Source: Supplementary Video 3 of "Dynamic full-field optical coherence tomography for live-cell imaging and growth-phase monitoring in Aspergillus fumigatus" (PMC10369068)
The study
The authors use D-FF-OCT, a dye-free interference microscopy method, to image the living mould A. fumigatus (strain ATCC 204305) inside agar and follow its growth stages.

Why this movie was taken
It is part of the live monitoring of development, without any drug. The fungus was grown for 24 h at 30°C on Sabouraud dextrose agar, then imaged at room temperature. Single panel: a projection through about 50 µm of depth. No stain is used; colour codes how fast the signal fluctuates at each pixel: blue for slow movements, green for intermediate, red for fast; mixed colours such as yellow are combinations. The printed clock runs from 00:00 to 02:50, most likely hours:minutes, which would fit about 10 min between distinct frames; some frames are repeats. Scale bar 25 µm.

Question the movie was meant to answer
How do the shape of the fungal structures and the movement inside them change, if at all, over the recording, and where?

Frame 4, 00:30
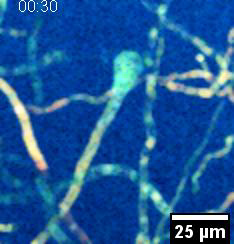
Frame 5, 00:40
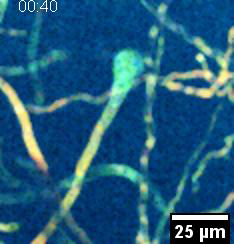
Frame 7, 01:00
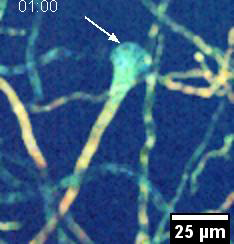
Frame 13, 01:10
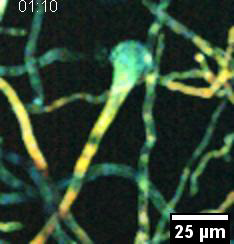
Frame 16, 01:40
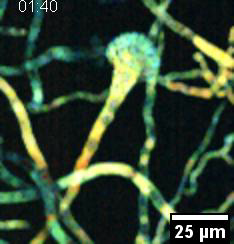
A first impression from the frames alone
Repeated passages of active cytoplasm in the same direction along one fixed tube. Seen: the far limb is bright at 00:30, and activity then lies over the crown (00:40) and near the stalk (00:50-01:00). The far limb and crown brighten again from 01:20, and a block then moves to the stalk crossing by 02:20, at about 10-20 µm per 10 min. The far limb becomes bright again at 02:50. The wall keeps its course. Inference: this cell may receive cytoplasm in pulses roughly every 70-90 min, all moving toward the stalk side; whether it joins the conidiophore's foot region is not resolved. Only two passages and one refill are seen, so regular timing is a guess.

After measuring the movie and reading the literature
Mould cell contents slide one way along tubes
In a living mould, bright blocks of active cell contents separated by dark gaps slid mainly one way along 4 of 13 tubes measured, including this curved one, a behaviour the authors had already described in a neighbouring tube.

The arched hypha behind the conidiophore keeps its course while its contents change place, but the movement is less regular than the first reader inferred. The movie's tint changes from frame to frame and ten frames are repeats, so I used the 18 distinct frames, scaled each one, and made a kymograph along the tube.

What goes against the claim comes first. Only 10 of 17 steps in the arch favour movement toward the stalk. The filling at 01:20-01:40 fits a fast entry, brightening in place, or the opposite shift. A left-right asymmetry test was not significant. The refill at 02:50 is one frame and has no measured direction.

The later part is clear. From 01:40 to 02:10 the last block's front lies at 182, 146, 107 and 72 px, about 17 µm per 10 min, and its rear follows, leaving a dark tube with a faint double outline. Shuffling frame order seldom gives so consistent a shift (p = 0.022). A beaded hypha, the stalk and another hypha in the same frames show none. The earlier passage is one small block moving about 40 px at 00:30-00:40, then fading.

Video 2, probably another field of the same run, is the stronger case: three of four tubes carry blocks one way, in 47 of 51 steps, at 11-15 µm per 10 min. Video 1 has none in three tubes. Over all movies that is 4 of 13 lines, so this is not a general property of these hyphae; my test can also miss single passages.

The simplest explanation is slow migration of cytoplasm broken into plugs by vacuoles. That a pattern moves is seen. That material moves, that gaps are vacuoles, and what drives it are untested here; the vacuole reading has support from the authors and a related method. The speed is of the order of the 50 µm/h extension quoted for a growing filament, but no tip was followed.

Pulses every 70-90 min are not supported: there are three unequal onsets. Supply to the conidiophore foot is not supported either: the tube crosses the stalk away from the foot and signal continues beyond.

The source paper already describes a 'serpentining' signal passing from one end of a tube to the other in Figure 4A and Video 2, not in all tubes. It does not mention the arch, a speed or repeats; Figure 4B seems to show the arch unmarked, and Figures 1-3 show another field. Bulk cytoplasm movement is established in other fungi. What is left is a modest new example with a speed and counts.

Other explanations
1) Travelling wave of organelle activity without moving material. For: the signal is fluctuation, not mass. Against: sharp blocks and gaps keep order; last block 49 then 40 px long (02:00, 02:10); emptied tube looks hollow. Not separable with this movie. 0.15.
2) Focus, drift or display scaling. For: strong tint changes. Against: shift survives per-frame scaling; other lines in the same frames peak at zero shift (beaded hypha, stalk, left yellow; upper right). 0.03.
3) Aliasing at 10-min sampling. For: 01:50-02:00 fits both directions, early stripes are short, opposite lag is also positive. Against: last blocks are 40-55 px long, moving about 36 px. 0.05 for 01:40-02:20, about 0.35 for the earlier passage and the 01:20-01:40 fill.
4) Back-and-forth movement. For: four arch steps favour the other direction. Against: these coincide with filling or dim frames; Video 2 shows no lasting reversal. 0.1.
5) Regular pulsing. Too few, unequal events. 0.05.
The last three are about direction or timing and can overlap with the best explanation.

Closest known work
Nearest: PMC10369068 (source, opened), same phenomenon in a neighbouring tube. Left as new: a speed (11-17 µm per 10 min), counts of tubes and steps, and this arch.
PMC12069525 (passages read): tipward drift of cytoplasm in the front three cells of Trichoderma reesei; same class, seconds scale, labelled endosomes, no vacuole-separated plugs.
PMC2694278 (opened): streaming up to 60 µm/s in Neurospora, slower in most ascomycetes; far faster than here.
PMC4364911 (passages read): model of convective flow in aerial hyphae, about 2 mm/h or more.
PMC11595662 (passages read): vacuoles lack dynamic signal in a related label-free method; no plug migration in passages read.
PMC11882455: search result only, flows in mycorrhizal networks.

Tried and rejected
Regular 70-90 min pulsing. Strictly one-way movement in the arch: only 10 of 17 steps. Left-right asymmetry on the arch: right sign late, not significant. Scaling and drift: rejected. Foot connection: no sign at the crossing. Extra tubes: V3 upper right peaks at zero shift although one block visibly crosses it, so my test can miss single passages; V3 low-left p 0.35; V2 upper right p 0.34; V1 0 of 3. Ten searches found no closer open report of slow plug migration; older closed literature not reached.

